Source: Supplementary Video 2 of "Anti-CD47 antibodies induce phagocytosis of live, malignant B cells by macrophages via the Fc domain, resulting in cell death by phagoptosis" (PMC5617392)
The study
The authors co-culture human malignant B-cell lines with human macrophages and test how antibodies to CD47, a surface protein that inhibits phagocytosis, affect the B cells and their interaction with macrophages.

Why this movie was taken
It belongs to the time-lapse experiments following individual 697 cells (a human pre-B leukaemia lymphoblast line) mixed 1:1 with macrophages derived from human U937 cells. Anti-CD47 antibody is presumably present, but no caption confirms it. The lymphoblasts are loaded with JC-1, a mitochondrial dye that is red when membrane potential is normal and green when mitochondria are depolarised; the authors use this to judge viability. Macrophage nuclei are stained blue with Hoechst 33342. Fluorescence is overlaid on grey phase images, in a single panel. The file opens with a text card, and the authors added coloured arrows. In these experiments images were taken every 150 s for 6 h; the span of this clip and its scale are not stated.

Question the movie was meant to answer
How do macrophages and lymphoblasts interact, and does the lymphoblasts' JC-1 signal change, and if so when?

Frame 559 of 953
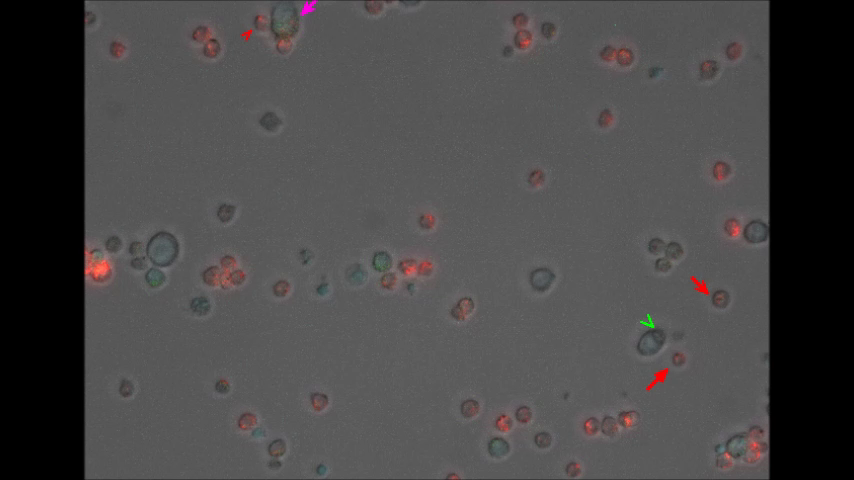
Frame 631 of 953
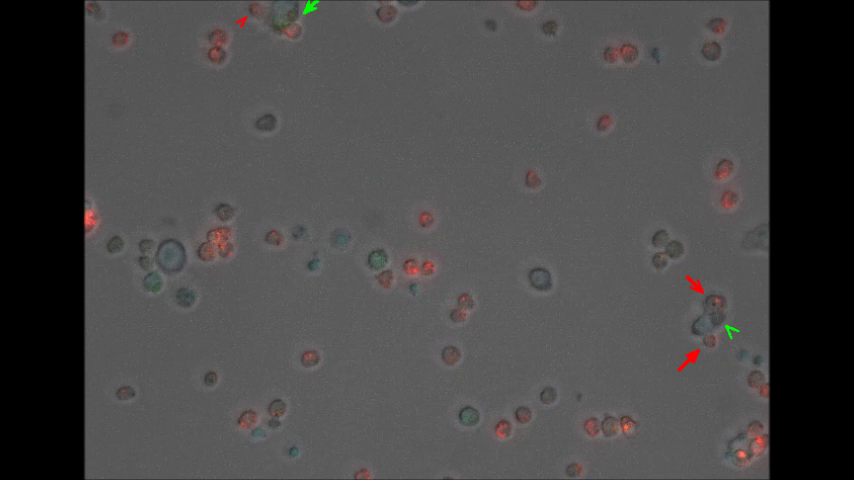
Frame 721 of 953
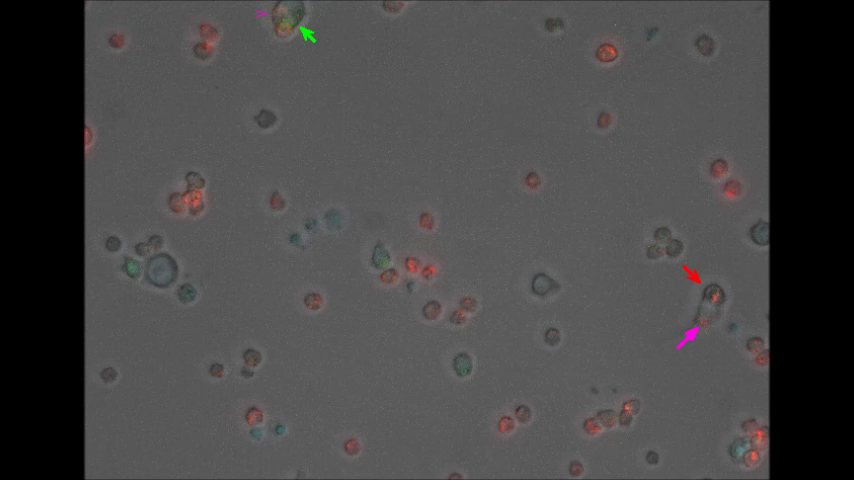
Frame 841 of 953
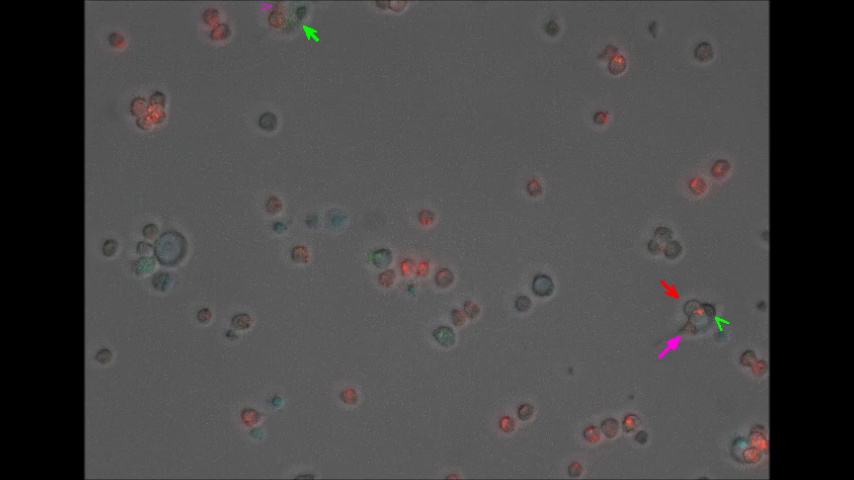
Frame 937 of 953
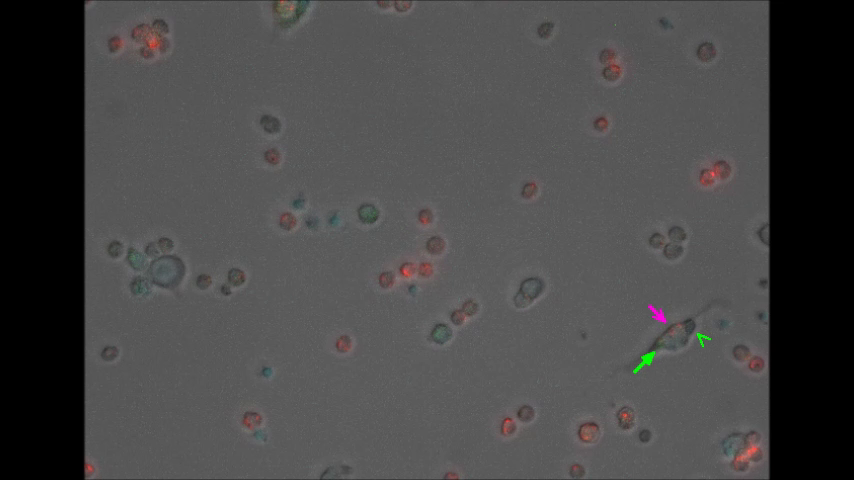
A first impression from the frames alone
Apparently covered lymphoblasts bulge out again, suggesting stalled or reversible cups. The upper lymphoblast first shares the macrophage's contour, then reappears at about 830 to 856 as a pale round bulge, still energised, before merging again by 883. The right-centre macrophage seems to cover a neighbour, which bulges out by 937. If real, uptake of a whole live cell is a contested process with a partial cup that can slip, and an outline can vanish without commitment. Overlap in a single focal plane, or a spacious phagosome pushing out the surface, would look alike.

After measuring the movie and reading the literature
Leukaemia cell bulges out before macrophage takes it
One living leukaemia cell that seemed to merge into a macrophage stood out again for about three images and then merged for good, but flat images cannot tell a slipping grip from a swallowed cell pushing the surface out or from simple overlap.

What cannot be tested comes first. These are single-plane images with no membrane marker, no label for cells still outside, and no antibody-free movie. They can show outlines merging and parting, but not whether a cell was inside.

The first reader saw two lymphoblasts merge with a macrophage and bulge out again. For one, the appearance is confirmed. The upper arrowed cell shares the macrophage's dark outline at 739-793, a pale round lobe stands out at 811-847, and it is gone by 883. That is 1 of the 6 lymphoblasts the authors arrowed, not all of which I could follow image by image. The second cell covers and re-protrudes, but its return is one final image. A cell on the top macrophage, which I first counted as a third, keeps its outline throughout and only swings round the macrophage, so it is dropped.

The lobe has about the radius of the free cell, but it is paler and nearly red-free, with red at the side facing the macrophage. That mismatch counts against reading it simply as the same cell sliding out. Red signal falls to about a third between 865 and 883, while field red falls 11 % from 847 to 883. The higher peak at 847 is a single, partly saturated image and is not interpreted. Drift and bleaching do not explain the lobe. One macrophage watched alone for 43 images made none.

The authors' arrow stays red, for live, through 865 and turns magenta, for phagocytosis, at 883. By their scoring the cell bulged before it was swallowed. Slow, partial uptake that shifts before completing is my best guess at 45 %. The main rival is a cell already inside pushing the surface out: in the other movie a marked cell turns green and then projects as a lobe, without leaving. Three arrowed cells bulge there, none as a live reversal. Plain overlap is also open, and the top cell shows it happens here.

The source paper reports that a small share of engulfed lymphoblasts re-emerged alive and plots it in Figure 3D. Figures 1 and 4 add nothing on bulging. Light-sheet work on soft IgG-coated beads already describes stalled uptake and sudden popping in or out. What is left as new is one in-out-in sequence on a live cell, with its cause untested. Its use is as a caution: a merged outline in flat images is not a safe time of engulfment.

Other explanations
1. Already enclosed, phagosome pushing the surface out, about 27 %. For: in the other movie a cell marked phagocytosed turns green at about 631 and then projects as a distinct round lobe from 703 to 865, beside an already-green neighbour that also projects; in this movie the green-chevron dead cell forms a corner lobe. Against: authors' arrow still red until 883; those lobes are darker or green, not pale. Full enclosure of those cells is itself the authors' scoring, not shown in 3D.

2. Simple overlap, the cell above or below the macrophage, about 20 %. For: no z information; the top-macrophage cell overlaps and swings while staying red and outlined. Against: the joined dark rim at 739-793 and the lasting red fall after 883.

3. A bleb of either cell, about 8 %. For: pale, nearly red-free lobe. Against: round and lymphoblast-sized.

Drift, repeated frames and bleaching are effectively excluded; a focus effect on lobe brightness is not fully excluded.

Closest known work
Nearest: PMC8585483 (passages opened), Vorselen et al. 2021. Macrophages on soft IgG-coated beads, light-sheet: 'popping' about 24 % and attempted partial eating about 14 % of events, more failure with soft targets; popping can be sudden release or sudden completion. Same: stalled or slipping Fc-receptor uptake. Differs: beads, 3D evidence.

PMC5617392 (source; passages and Figures 1, 3, 4 opened): live lymphoblasts re-emerge after engulfment; same cells and assay.

PMC12716991 (passages opened): target tension biases trogocytosis against phagocytosis; no slipping in the passages read. PMC4622648 (passages opened): rapid sequential uptake of Daudi cells; no reversals in the passages read.

PMC6425032, PMC13142426, PMC2991294: openings only, on uptake mechanics and cup shape.

Left as new: one in-out-in sequence on a live 697 cell before the authors score uptake.

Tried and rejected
Case C as a third reversal: withdrawn after viewing every image. Automatic outlining and solidity: failed on pale lobes, discarded. Radial edge fits: failed at 613 and 847 and in several Case B images. The red rise at 847 as hyperpolarisation: rejected, single image, near-saturated pixels, overlap and focus not separable. Case B as independent proof: rejected, return seen in one image. Left-macrophage control: crop missed the cell. With and without antibody: no control movie.

